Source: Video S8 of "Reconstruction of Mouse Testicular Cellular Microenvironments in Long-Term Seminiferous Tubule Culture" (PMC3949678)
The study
The authors cut mouse seminiferous tubules into pieces of about 1 mm, let cells spread from them on a culture dish at 37°C, and follow the mixed culture for weeks without sorting the cells. The tubules contain Sertoli cells, peritubular myoid cells and spermatogonia.

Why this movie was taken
It is the short-term, closely timed view of how cells arrange themselves in the culture; another movie follows this over weeks. It is a single phase-contrast view (10X objective) with no fluorescent marker, so cell types cannot be told apart by colour. No treatment is stated; mouse strain, mouse age and culture age are not given for this movie. One frame per 12 minutes, 29 hours in total. The file seems to be a recording of a computer screen, with the authors' caption over the picture; the small printed clock and the scale bar's length are not readable. How file frames map to real time is unsure: there are more than 29 hours needs, and the first and last look very alike.

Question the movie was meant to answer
Do the cells and the groups they form change in shape, position or connection over about a day, and if so how?

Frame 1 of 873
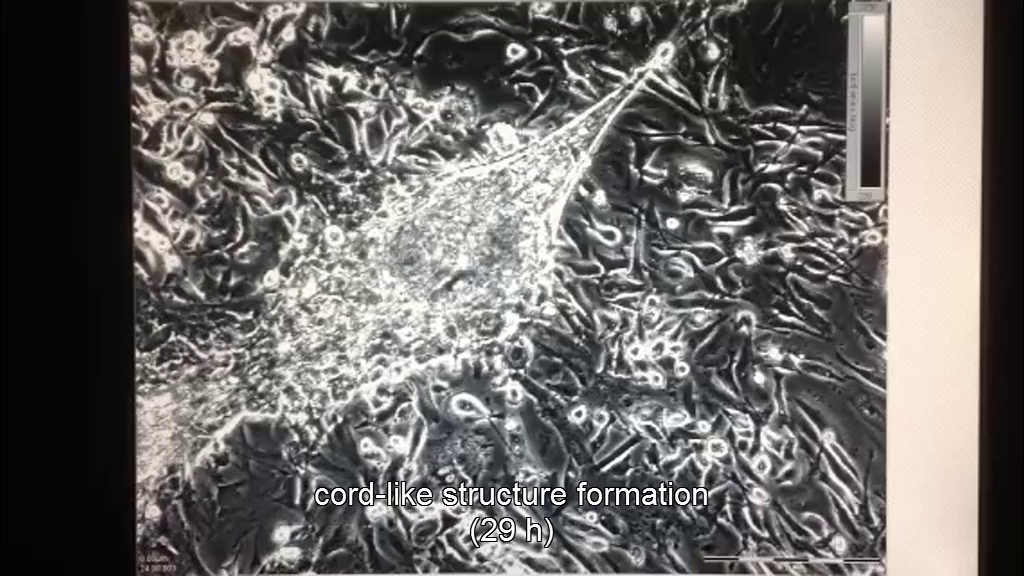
A seminiferous tubule has been taken apart and its cells are being left to organise themselves. In the testis, Sertoli cells form the epithelium that supports spermatogonia, while flattened, contractile peritubular myoid cells wrap around it; the two somatic types together build the basement membrane between them. In other testis cell cultures, Sertoli and myoid cells can re-form cords through cell adhesion, migration and pulling on matrix. This movie asks whether such groups change shape, position or connections within about a day.

The culture is already partly organised. Cells have gathered into a dense mass, probably several layers thick, since individual outlines are lost in its scattering, granular interior. The mass narrows into a taut strand, and its smooth, inward-curving edges there suggest that cells are pulling against an anchorage at the tip, though one frame cannot show force. At its other end it broadens and continues into a second dense region. Around it, spindle-shaped cells, plausibly myoid or Sertoli cells, lie as a looser layer with cell-poor gaps. Scattered round, refractile cells could be germ cells, dividing cells or detaching, dying cells; phase contrast alone cannot decide. Whether the mass is gathering, stretching or spreading is not yet known.

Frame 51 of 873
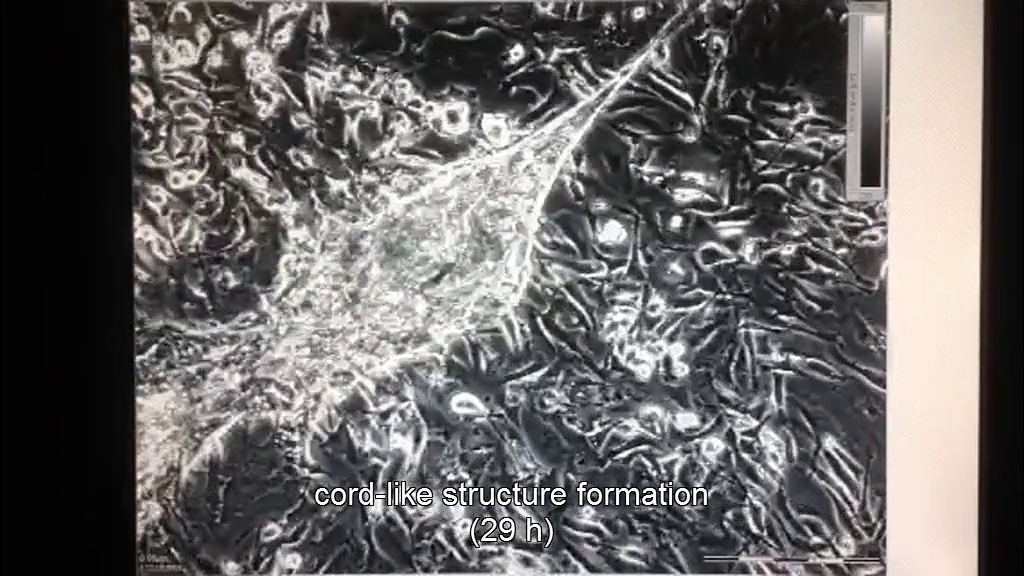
The mass is pulling itself together: its margins draw inward while it stays connected at both ends, so it is narrowing into a cord rather than spreading. The concave flank below the strand and the underside of the mass both retreat, while a large refractile cell in the layer beneath keeps its place, so this is real movement relative to neighbouring cells. The retreat is gradual, and the ragged flanks become smoother and better defined.

Cells along the underside now point outward from the edge like short spikes, as expected if they still grip the dish or their neighbours while the mass draws back. Actomyosin contraction transmitted through cell junctions and matrix is the probable motor, perhaps with myoid cells contributing; inward migration could also play a part.

Late in the interval, the round cell at the strand's tip is no longer distinct, and a straight, thin strand runs on past its former position. The anchorage therefore probably lies farther out than I first suggested.

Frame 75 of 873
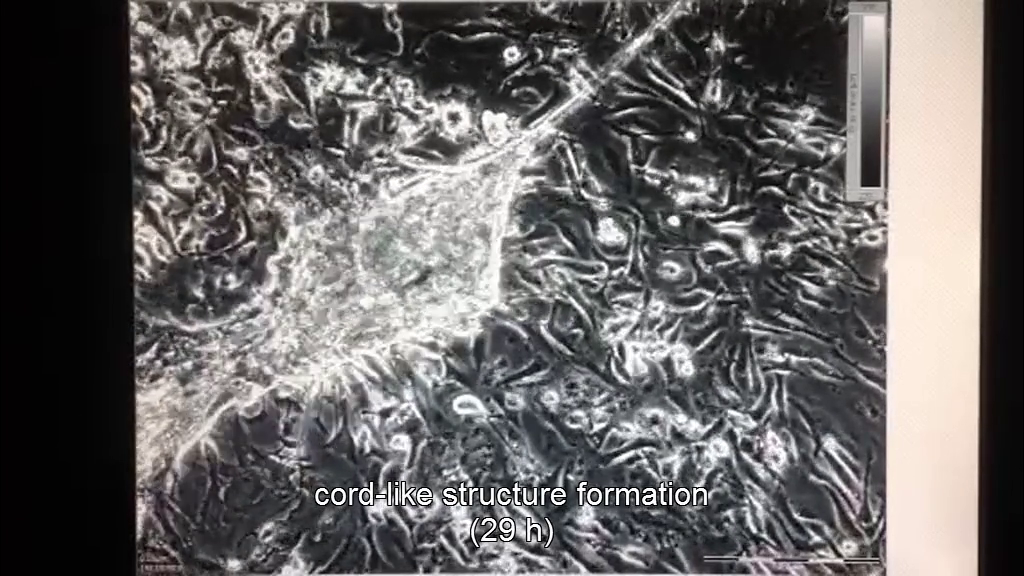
The mass keeps contracting, now chiefly by drawing its strand-side end back toward its main body. The flank below the strand retreats while the large refractile cell in the layer beneath again holds its place. The broad root of the strand shortens too, leaving a longer stretch of thin, straight strand that still runs out of view, so the connection survives as the mass withdraws from it.

That flank has changed from a curve to a nearly straight, bright edge between the strand's root and a sharp lower corner. This is what a tensed margin pinned at two points would look like, probably carried by aligned cells with actomyosin bundles or stretched matrix. The underside has smoothed as well, out to the second dense region.

Spindle-shaped cells occupy the vacated ground, many pointing toward the margin. They may be an underlying layer uncovered as the mass peels back, or cells left behind or moving in; those alternatives remain open.

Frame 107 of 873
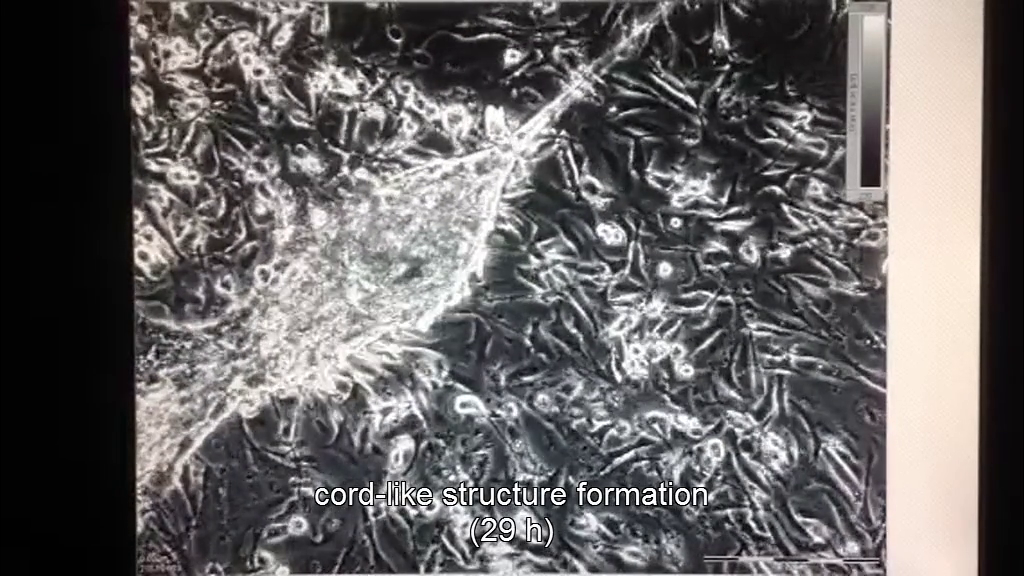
The mass has lost its lower corner, and its flank is rounding up as contraction goes on. The straight edge holds at first, then the corner is cut off obliquely and drawn in, leaving one bowed margin from the strand's root to the underside. I suggested this margin was pinned at two points; the lower hold has since yielded, probably because cell-matrix or cell-cell attachments there slipped or peeled. The dark cleft inside the mass follows the retreating flank, but less than half as far, while the large refractile cell outside stays put. The mass is therefore still being drawn away from the cleared ground, with its periphery closing faster than its interior.

Fine, straight threads now cross the cleared ground from the retreating flank. They could be retraction fibres, stretched cell processes or matrix. Spiky cells along the underside still appear to resist.

At the strand's root, the upper margin and flank now meet in a sharper apex, and the strand remains continuous. This attachment outlasting the corner would favour an elongated, cord-like shape over a rounded clump.

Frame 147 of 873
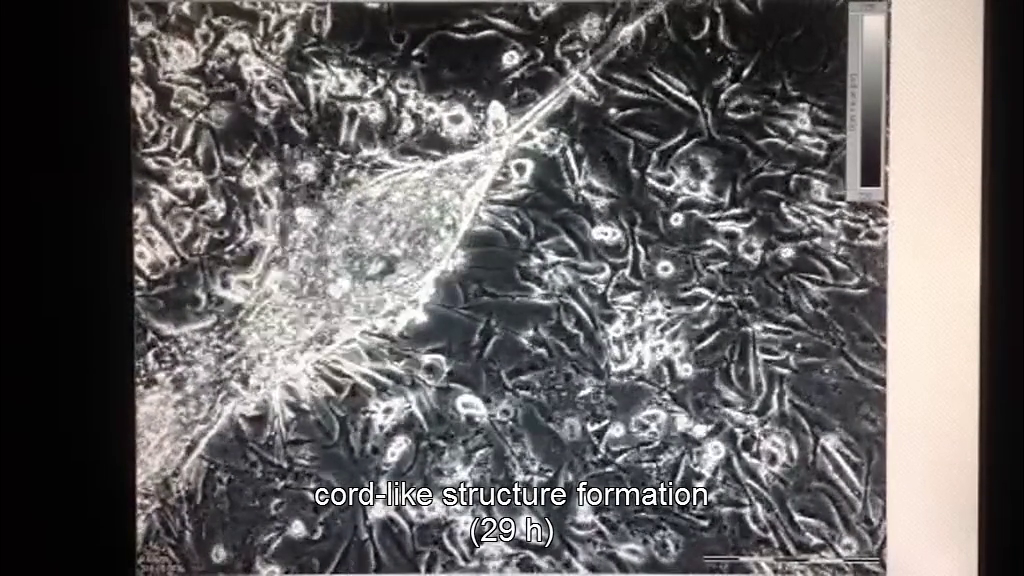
The mass now moves more nearly as one body: its interior keeps pace with the edge, where before it lagged behind. The dark cleft inside it shifts inward, away from the cleared ground, by about as much as the flank retreats, and also away from the strand, while the large refractile cell outside holds its place. Contractile tension is therefore probably transmitted through the whole tissue, with the edge cells no longer outpacing it.

Bright, rounded bodies gather on the lower flank and travel inward with it. They may be cells that lost their grip and rounded up, though germ cells or cells piled against the edge would look similar. Straight threads still bridge the bare ground, so some links to the surroundings probably persist. Along the underside, the crowded spikes become longer, more separate processes as the margin behind them tightens, consistent with cells being stretched between the mass and their attachments.

The strand stays straight and continuous, and the end joining it tapers further, consistent with tension along a forming cord.

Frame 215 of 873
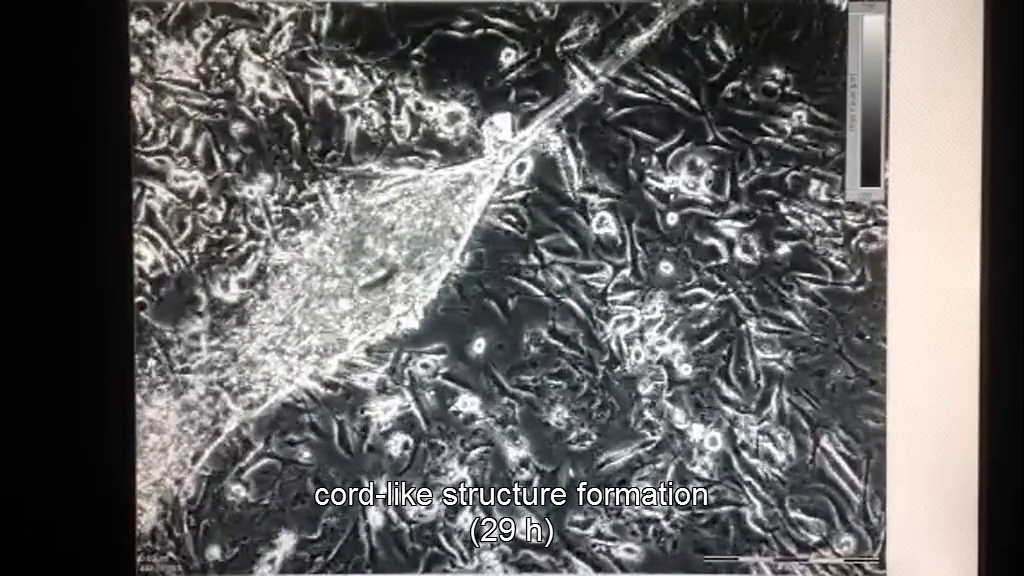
The mass has stopped withdrawing as a body and is now tightening along its length. Its flank and interior cleft barely move away from the cleared ground, so the earlier retreat has stalled, perhaps because pull toward the strand and the second dense region now nearly balances. The cleft narrows and slants along the long axis, and the upper margin flattens from bowed to slightly inward-curved at the strand's root, both fitting axial stretch.

The underside changes most. Its spiky cells shorten and disappear, and its notched edge straightens into a smooth line reaching the second dense region. The cells may have released and retracted, or aligned with the margin and joined it. The threads across the cleared ground also disappear, so side attachments are being lost while the end connections persist.

The strand broadens into several parallel lines, consistent with added cells or matrix. A spindle cell on the cleared ground rounds up, either entering division or detaching. The large refractile cell, a steady teardrop until now, becomes a compact ring within one 12-minute step, with a second bright, irregular body beside it; it may be dividing or breaking apart.

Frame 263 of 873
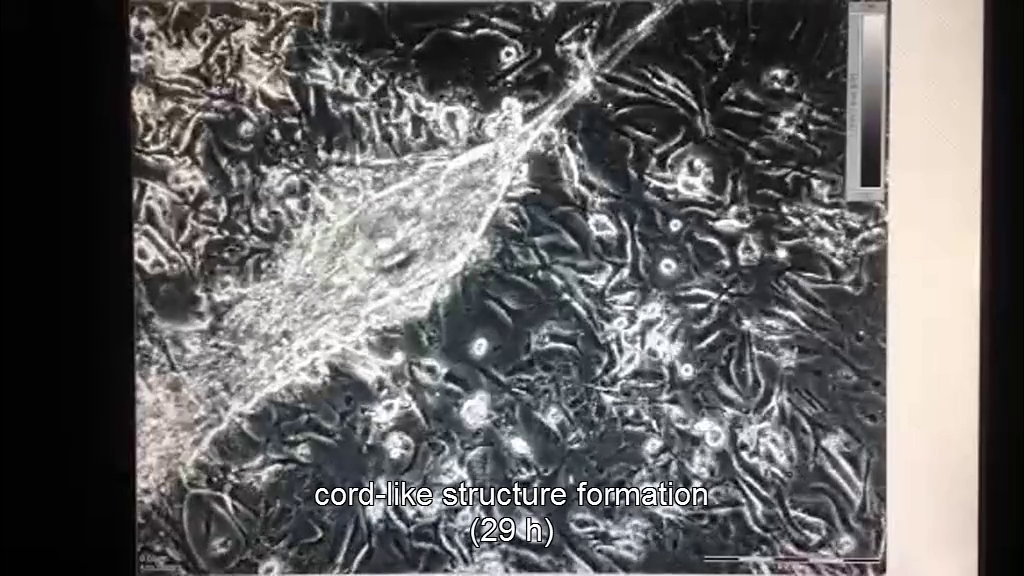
The mass has reversed its travel and now slides toward the strand, while narrowing from its upper side and turning from a wedge into a spindle in line with it. Its thick upper margin draws in from near the old border to an oblique, bright edge running back from the strand's root. A thin, straight line initially stays along the old border, probably stretched cells or matrix left behind, with a looser cell layer in the wedge between.

The interior cleft travels toward the strand by most of its own length, undoing part of the earlier withdrawal, while tissue near the second dense region hardly moves. The mass is therefore lengthening, probably pulled along its axis as well as squeezed across it. As its broad part slides along, the flank near the root bulges back over a little cleared ground. Long bright streaks beneath the surface suggest that cells or matrix are aligning with that tension.

Farther along, the underside draws in a little and regains a fringe of outward-pointing cells. The smooth edge I described was therefore temporary: attachments there probably release and re-form, or new cells come under load. Both end connections persist. In the layer outside, the refractile cell that had rounded up becomes a larger, ragged, granular body, which favours breakdown.

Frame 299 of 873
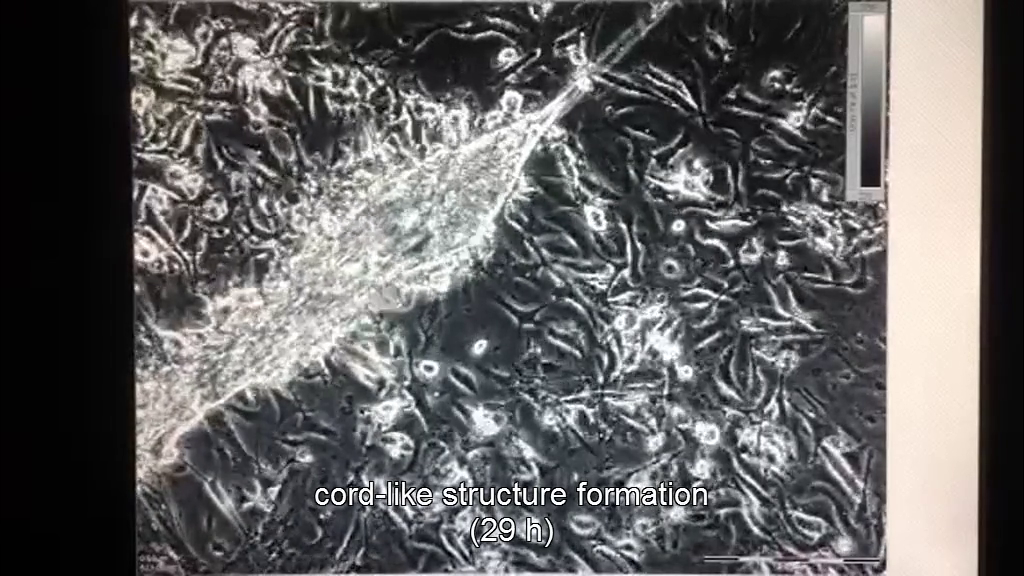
The narrowing has spread to the junction with the second dense region, so the whole tissue is becoming one tapering cord. The underside near that junction draws up toward the long axis, mostly early in the interval. Slender cells with fine processes now lie on the ground it gives up, many pointing back toward the edge, probably cells being stretched as they keep their grip. A splayed bundle farther along the same margin also persists, supporting local resistance there.

The lower flank barely moves, but the interior cleft shifts toward the strand and the upper side. Tissue is therefore probably still being drawn along the axis, with contraction uneven between regions. The root tapers further, and the strand stays continuous.

On the upper side, the line along the old border and the bright oblique edge both fade into a granular, ragged margin. That edge was thus not a lasting cable; its cells or matrix may have relaxed, detached or been incorporated into the mass.

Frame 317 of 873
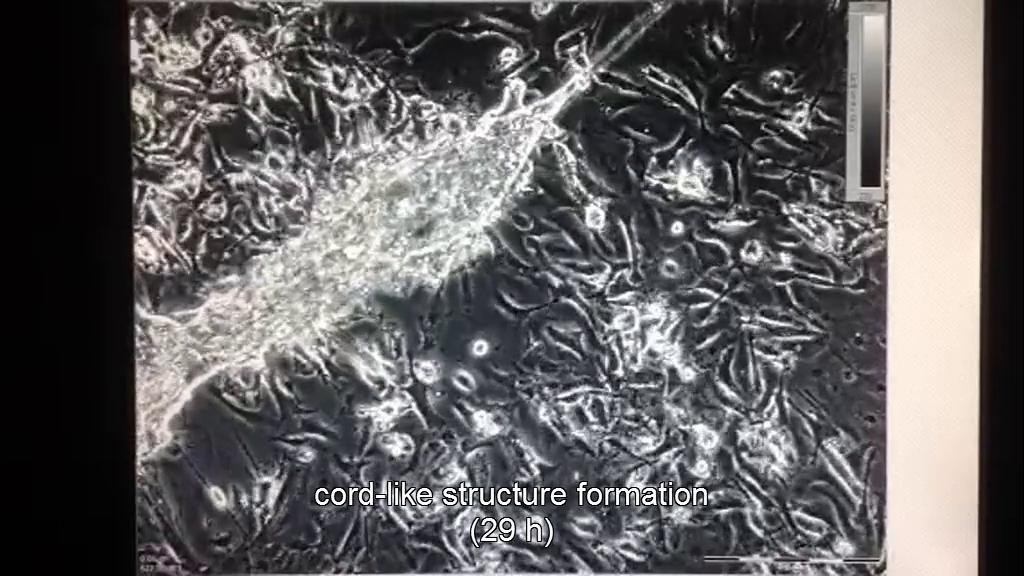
The junction with the second dense region swings bodily toward the upper side, most of it within a single 12-minute step early in the interval. Its underside lifts by about a quarter of the junction's width, and its upper margin moves outward by nearly as much, while the surrounding layer stays in place. The tissue there is thus displaced far more than it is narrowed. Features toward the strand shift less, so the cord pivots, and its interior keeps sliding toward the strand. So abrupt a swing suggests that tension, probably from actomyosin, had built up until attachments along the underside gave way.

The loose upper margin near the junction becomes a clearer, inward-curved edge. Farther along the upper side, the granular fringe thins and separate spindle cells become distinct beside the mass, probably having been covered or blurred by it.

Along the underside, clustered slender cells still reach outward from the edge, so some local grip remains. The strand-side flank retreats less and becomes knobbly, and its root stays joined to the strand. Neither end breaks during the swing, which fits tension carried along a continuous cord.

On the cleared ground, a spindle cell beside the refractile cells rounds up, while a neighbouring round cell loses brightness. Division, detachment and respreading remain possible.

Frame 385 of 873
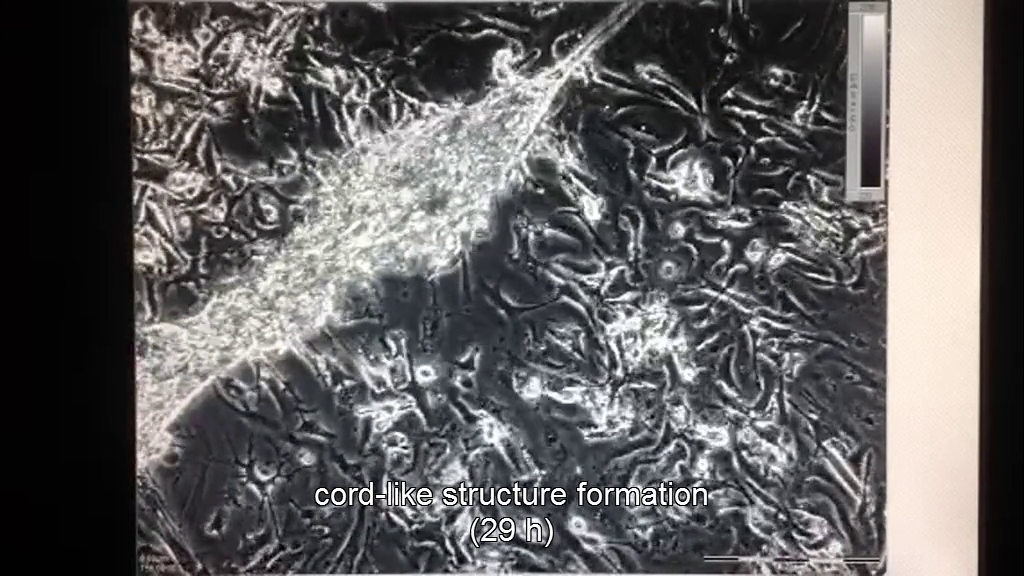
The cord keeps sliding toward the strand, and late in the interval its strand half shifts abruptly toward the upper side. The interior cleft drifts gradually along the axis while rounded cells in the surrounding layer stay in place, so tissue is still being drawn toward the strand; the end at the second dense region hardly moves, and the cord lengthens. In the last 12-minute step, the knobbly bulge on the flank pulls inward and the tissue behind it moves too, opening a strip of bare ground. This probably reflects tension building until local attachments slipped.

Near the second dense region, the underside sharpens into a smooth, continuous border, with slender cells now more separate below it. Much of the fringe there has probably lost its grip on the mass. The strand shifts toward the upper side but stays continuous, and its knotted root smooths, consistent with realignment under load.

The bright, round cell below the mass elongates, and a dimmer, forked cell finally occupies its place, suggesting respreading rather than death; division is unproven. The large teardrop cell of the early culture is by now only a ragged, granular remnant, so it probably died. Nearer the second region, a star-shaped cell with long processes becomes distinct on cleared ground.

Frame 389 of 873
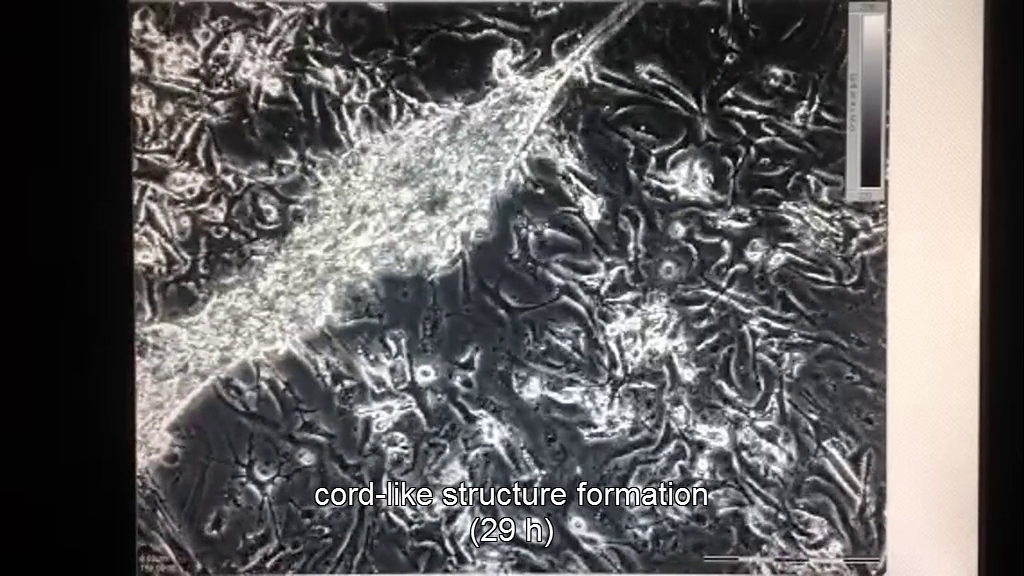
The cord holds its shape, and so does every cell around it, because these frames still show the same 12-minute time point. The flank that had just pulled inward, the strip of bare ground beside it, the strand and the forked and star-shaped cells are all unchanged.

Nothing can be read from this about balance, recoil or a tear after the recent withdrawal, since no biological time has passed. Whether the shift has ended or is still under way remains open.

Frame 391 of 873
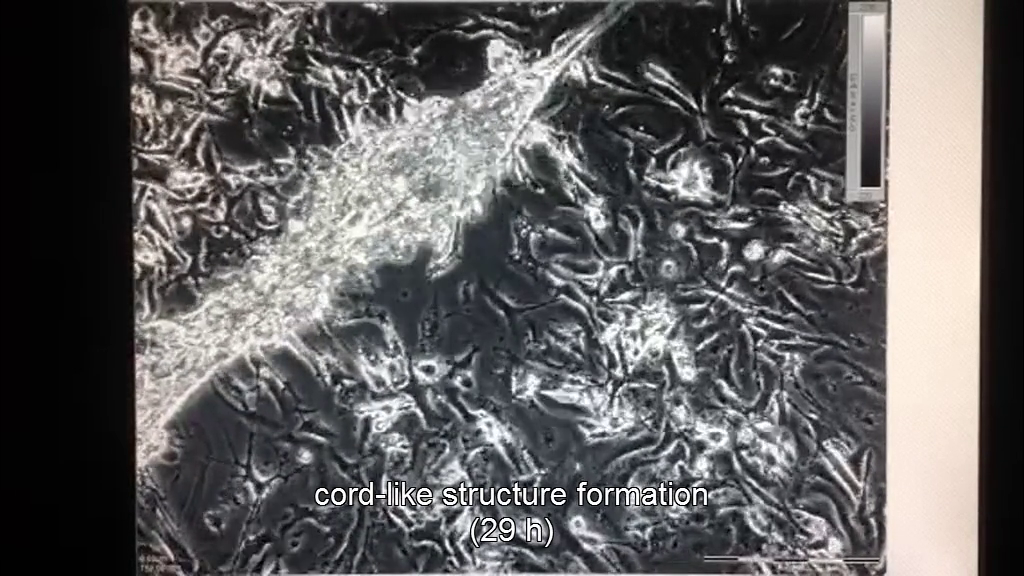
The whole cord swings farther toward the upper side within 12 minutes, continuing the shift that opened the strip of bare ground. Its flank, interior, upper margin and strand all move together, about twice as far at the strand end as near the second dense region, so the cord pivots about that second region. The small round cell on the bare ground and the surrounding layer hold their places. This is displacement more than narrowing, and it probably follows the loss of side attachments along the flank, letting tension, probably from actomyosin, pull the tissue across.

Withdrawal is uneven: the margin pulls back on both sides of a narrow, hooked tongue that still reaches outward. The tongue is probably one or a few cells that kept their grip while neighbouring attachments slipped, so local adhesion seems to decide where the edge can follow the pull.

The strand stays continuous. Beside its root, a looped, spread cell becomes a compact bright body, perhaps by rounding up or retracting. The recording advances by its usual 12 minutes here, so the swing really is fast compared with most of the earlier drift.

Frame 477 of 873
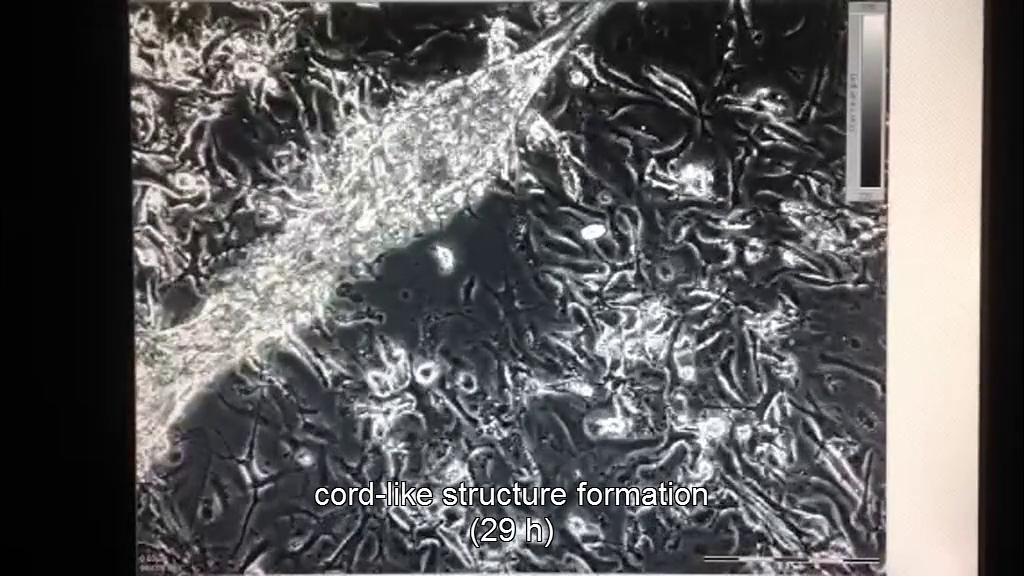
The cord finishes its swing and pulls its lower flank clear by leaving the tongue behind. The flank retreats mostly early in the interval and then slows, settling into a straighter, almost continuous edge. The tongue narrows to one compact, refractile body joined to the edge only by a fine thread, while it and the small round cell nearby hold their places. This supports my reading that the tongue gripped the dish. It is probably a cell that rounded up once its neighbours slipped away, tethered by a stretched process or retraction fibre; whether it is alive is unclear.

The dark interior patch moves inward with the flank at first and then stops as the edge stops, so the tissue is again shifting as a body. The movement fades over two or three 12-minute steps, as expected if remaining attachments take up the load. Splayed cells below the strand's root still hold, and both end connections persist. On the upper side, more separate spindle cells emerge as the ragged margin thins.

On the cleared ground, the forked cell elongates into a spindle, showing active reshaping. A bright, smooth oval cell appears in the surrounding layer, probably rounding for division or detaching.

